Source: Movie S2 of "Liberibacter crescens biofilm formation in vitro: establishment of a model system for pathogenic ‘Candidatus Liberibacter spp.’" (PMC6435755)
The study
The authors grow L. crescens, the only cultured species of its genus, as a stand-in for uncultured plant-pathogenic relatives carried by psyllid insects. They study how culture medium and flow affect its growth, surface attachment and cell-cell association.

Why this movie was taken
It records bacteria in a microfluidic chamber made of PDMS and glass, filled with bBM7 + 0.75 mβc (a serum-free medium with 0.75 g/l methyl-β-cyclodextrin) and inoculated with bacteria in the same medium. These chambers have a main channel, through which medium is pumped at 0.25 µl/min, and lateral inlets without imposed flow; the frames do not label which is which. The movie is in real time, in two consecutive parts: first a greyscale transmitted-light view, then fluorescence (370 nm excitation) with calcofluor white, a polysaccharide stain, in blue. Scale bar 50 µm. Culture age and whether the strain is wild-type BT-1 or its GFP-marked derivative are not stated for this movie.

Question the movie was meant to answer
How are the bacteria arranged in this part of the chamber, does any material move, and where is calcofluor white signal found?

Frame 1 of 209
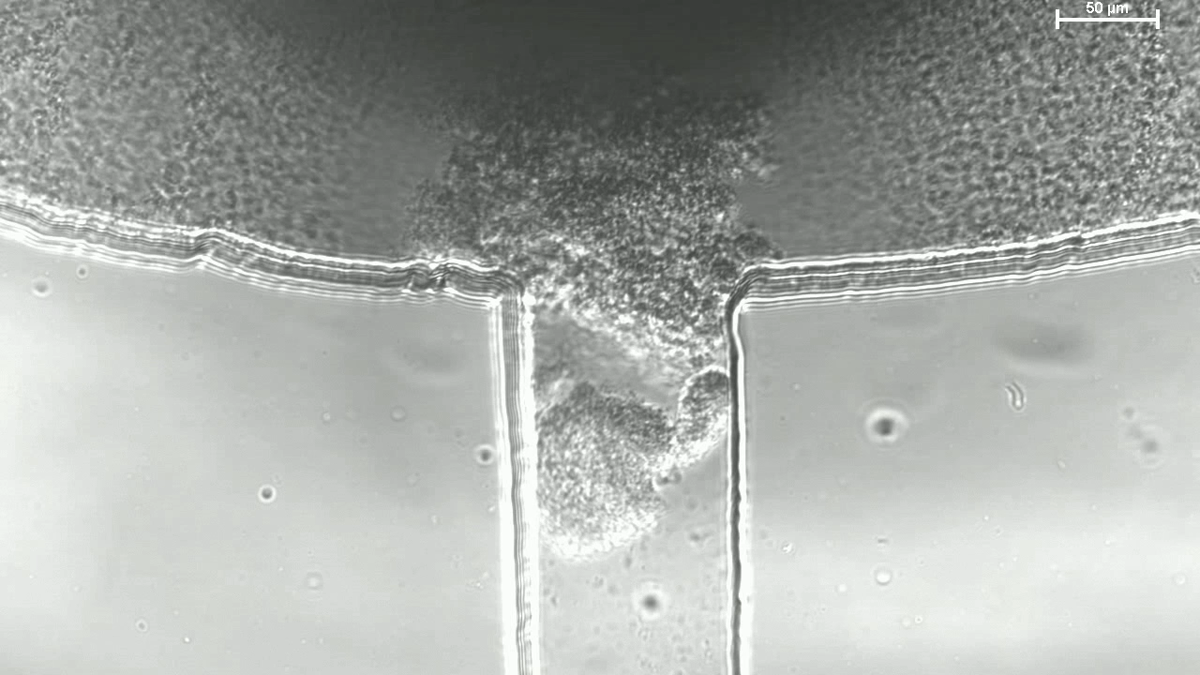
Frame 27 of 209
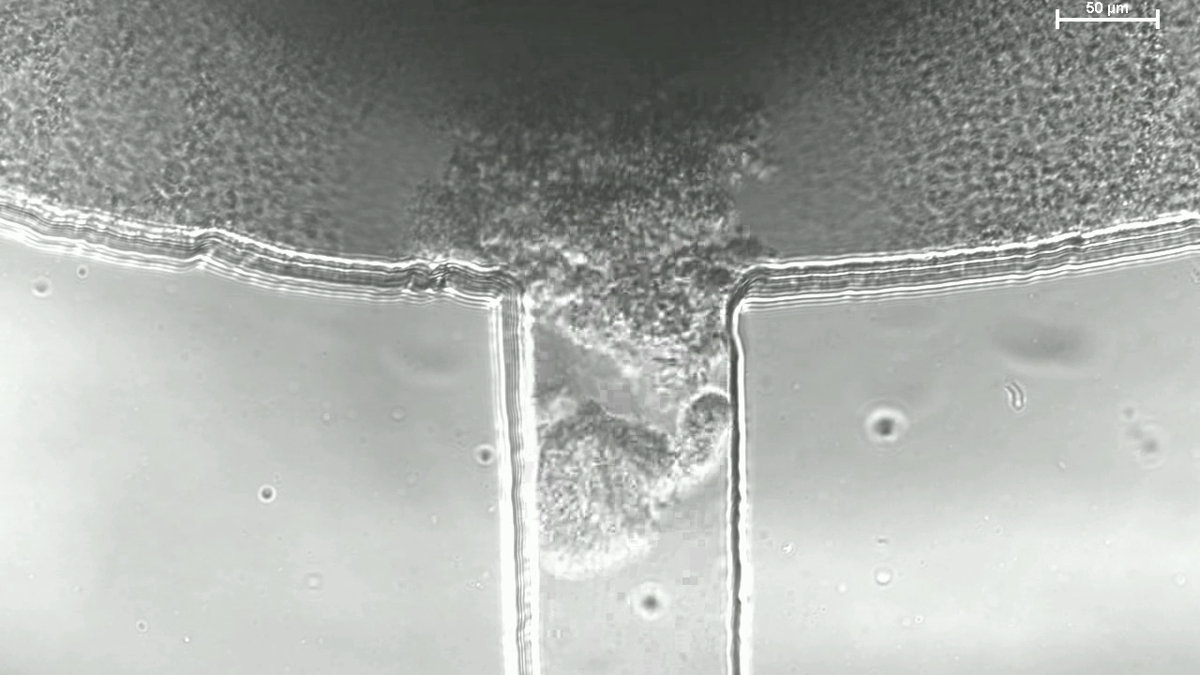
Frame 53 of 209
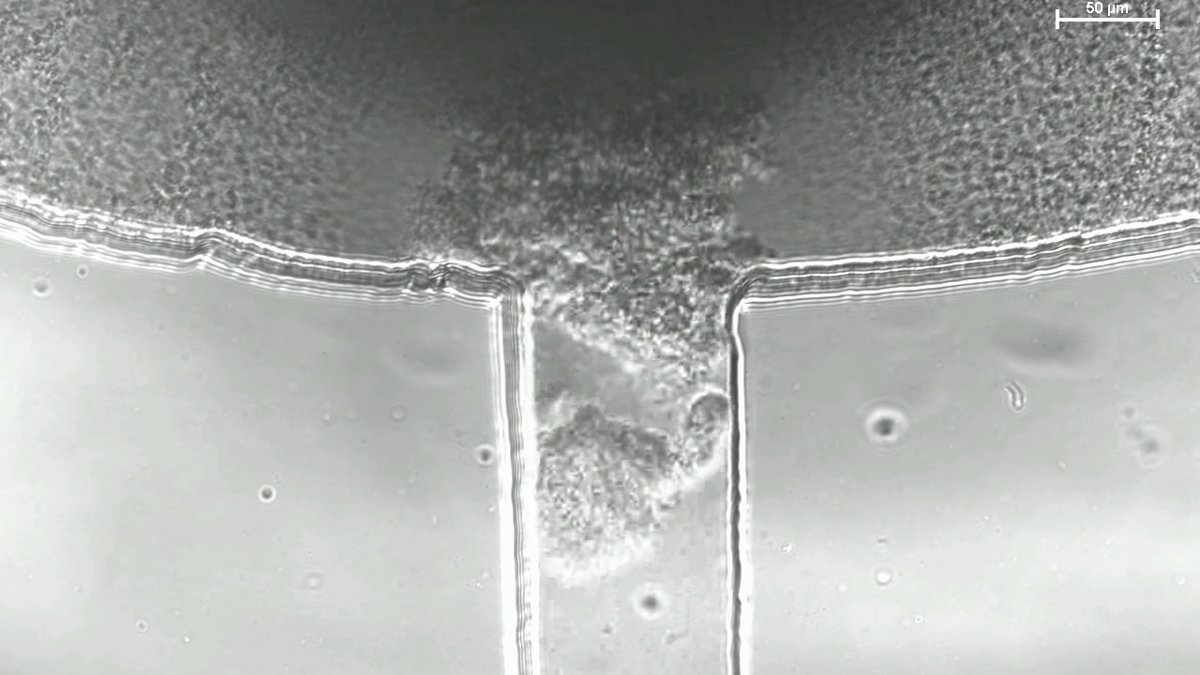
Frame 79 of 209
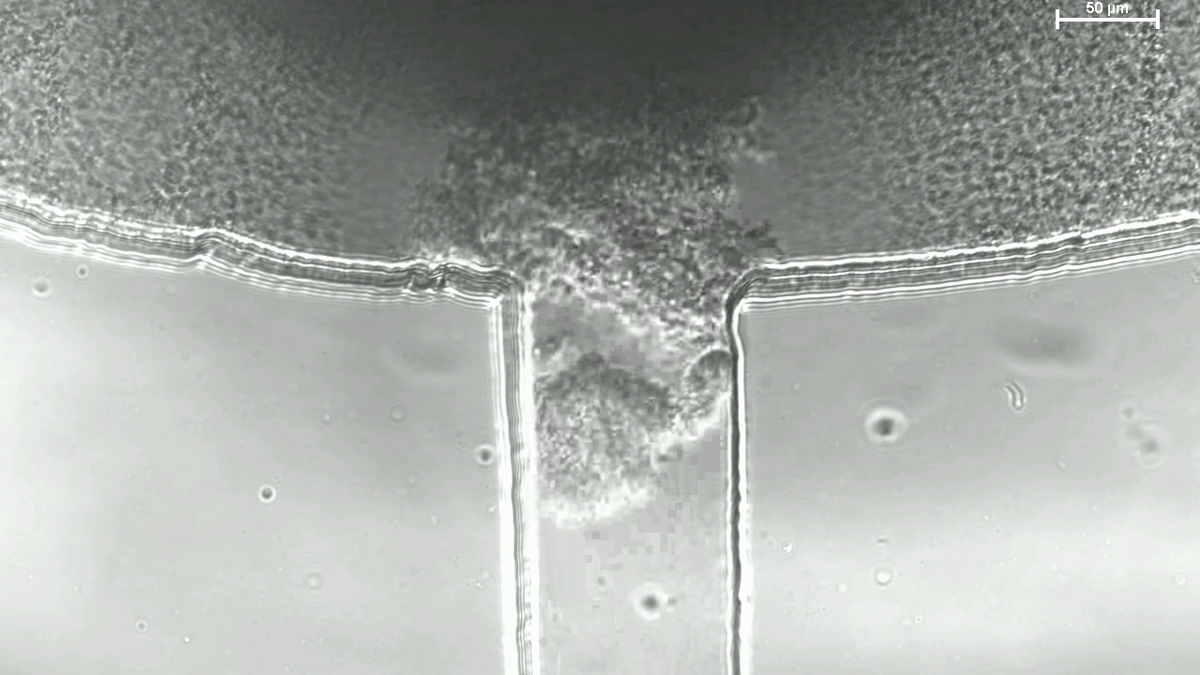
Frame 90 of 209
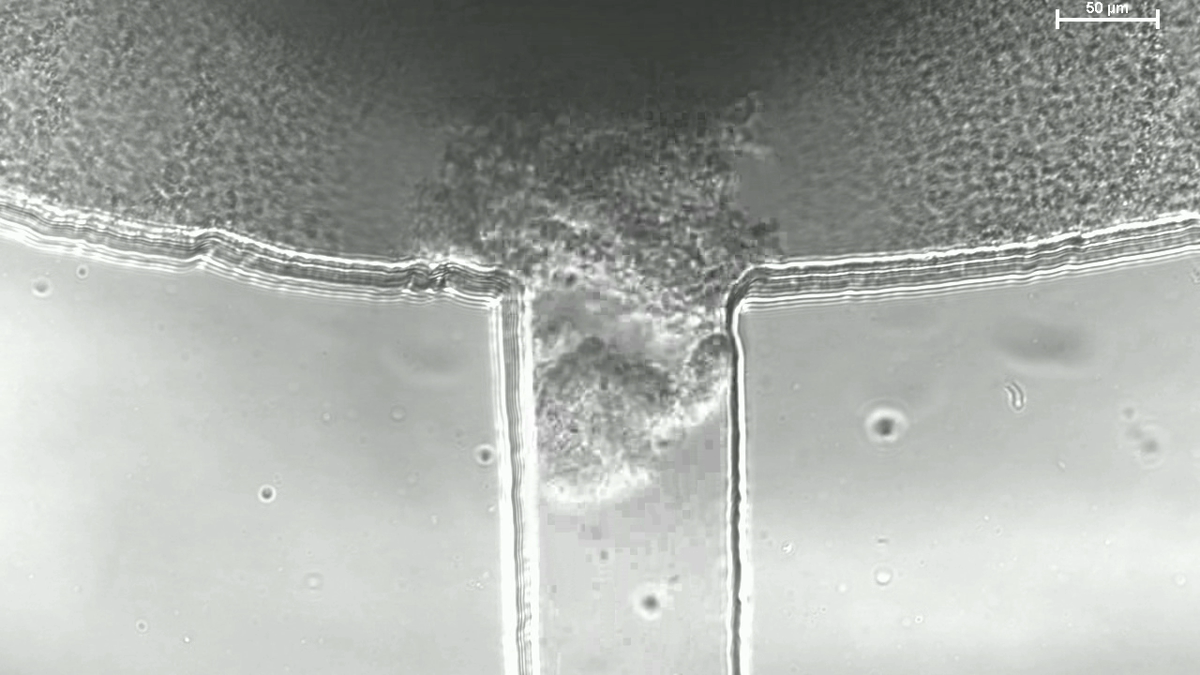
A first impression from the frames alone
Firm attachment and strong calcofluor staining are uncoupled: the immobile layer stains weakly and the moving plug intensely. The granular layer stays in place throughout yet glows only weakly, while the aggregates that slide along the walls are saturated with calcofluor signal. The outer corner clump is both bright and anchored, so the relation is not a simple inverse. In many bacteria, separate systems mediate surface attachment and cell-cell cohesion. Here the calcofluor-binding polymer may serve mainly cohesion while adhesins hold the layer. The layer is probably thinner and probably feels less force, and either could produce much of the contrast.

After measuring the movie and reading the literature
Fixed bacterial layer dim, moving clump bright
In one movie, bacteria spread as a still layer take up little of a sugar-polymer stain while a clump sliding in the neighbouring channel is bright enough to clip the image, but thickness, dye supply and weaker flow could explain the difference, and the paper's Figure 8c already shows a similar contrast.

The deciding tests, stain per cell and matched shear, cannot be run on this movie, and there is one movie, one chamber and one plug.

Two communities of Liberibacter crescens meet at the mouth of a narrow channel: a granular layer across a wide compartment and lumpy aggregates that partly block the channel. The layer is still: 0 of 30 tiles moved in the greyscale part, and the test recovers injected shifts of half a pixel in 25 of 30. In the fluorescent part the layer has too little detail for an equally strong test. The plug travels roughly 30-36 um back and forth. The layer is dim, 82-98 on the display scale, against 60-65 in fluid or untextured floor and a flat 246 in the aggregates. The bright, anchored clump is really one pinned corner; the other four mouth and throat sub-regions shift or deform. The observation stands, with that narrowing.

Its meaning does not follow. The bright material is clipped, so the contrast is a lower bound, at least 5-10-fold above floor. A plug filling a chamber tens of micrometres deep would outshine a thin layer that much at equal stain per volume (inference; thickness unmeasured). Half to two thirds of the layer's glow above PDMS is also in the untextured zone. Stillness is also not firmness. The compartment wall fits a circle of about 1.2 mm radius, so it looks like an inlet pad where flow is several to many times slower than in the 101 um channel (inference). Layer texture fades within about 130 um of the mouth, where flow would converge, though focus, shading or scouring may contribute.

The source paper already pictures the contrast. It says floating aggregates arise from lateral inlets, move when chambers are handled, and carry polysaccharide. In Figure 8c attached GFP patches are nearly dark in the calcofluor channel while the aggregate is bright. On closer viewing that panel is lit mainly at its centre, and the attached patches nearest the light are faintly blue, so it does not prove less stain per cell. The Discussion suggests attachment takes priority over matrix under flow. Against a simple split, batch biofilms on glass are covered with calcofluor-positive material.

Separate anchoring and cohesion are known elsewhere: Bap1 and RbmA in Vibrio; in the related Rhizobium, excess calcofluor-stained cellulose gives large flocs that come off surfaces easily.

Verdict: real pattern, already pictured in the source; cause and mechanism untested.

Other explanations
1. Separate systems: adhesins hold the layer, a calcofluor-binding polymer holds the clump (reader's idea). For: paper names tad/flp genes and about 287 pN adhesion in this medium; precedents in Rhizobium and Vibrio. Against: batch biofilm attached to glass is covered by a calcofluor-positive layer (Fig. 7; the glass side is mainly green in 7e); 1 bright corner here is pinned; no mutant, enzyme or shear test. About 0.15 as the main cause.
2. Flow-dependent matrix production, the authors' own suggestion. For: Fig. 8b,c. Against: the layer here seems to sit in a wide, slow pad (inference). About 0.3 as a contributor.
3. Dye delivery or trapping: stain in flowing medium with KOH for 6 h (described for the GFP experiments); a plug may retain dye, solids or dead-cell glucans. For: no unstained control. Against: fluid around the layer and in the lumen is above PDMS (60-65 against 27), so dye or medium fluorescence probably reaches both. About 0.25 as a contributor.
4. Different force only, equal attachment strength. For: geometry. Against: nothing in the movie excludes it. About 0.6 for the motion half.
5. Compression freezing the layer. Against: the layer is strongly textured in part 1 and the aggregate is not frozen; the injected shifts test the measurement, not the encoder. Under 0.05 in part 1; part 2 not resolved.

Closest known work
Nearest: PMC6435755 (source, opened): same organism, chamber type and contrast (Fig. 8c). Left as new: only the pinned bright corner (n = 1), the lower-bound numbers and the texture gradient.
PMC3520766 (passages read): Rhizobium, same family. A celC mutant with longer calcofluor-stained cellulose fibrils flocculates heavily, flocs are dispersed by cellulase, and its unstable aggregates are easily removed from surfaces. Same: more polymer goes with clumping and weaker hold. Differs: genetic, other genus, polymer identified.
PMC3161981 (passages read): Vibrio cholerae RbmA strengthens cell-cell contact, Bap1 anchors the base. Differs: proteins, not calcofluor.
PMC11449490 (passages read): Ralstonia EPS I needed for biofilm under flow, not static; opposite direction.
PMC6590827 (passages read): L. crescens in similar chambers, 80 um wide, 50 um deep; no calcofluor in passages returned.
PMC8832773 (passages read): L. crescens under osmotic stress; no calcofluor in passages returned.
PMC8513845 (not opened): Tad pili in L. crescens, abstract opening only.

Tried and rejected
Drift as the cause of stillness: rejected, part 1. Stain ratio as a quantity: rejected, clipped. Fine-scale match of layer stain to texture: none. Part 2 as independent proof of stillness: rejected, too little detail. The mouth clump as an anchored whole: rejected, only its left corner is pinned (1 of 5 sub-regions). Fig. 8c as clean proof of less stain per attached cell: rejected, uneven DAPI lighting. Ordinary vignetting as the cause of the layer gradient: unlikely, blue rises toward the frame edge. Movie S1: no stain. Fig. 8c could only be judged by eye.

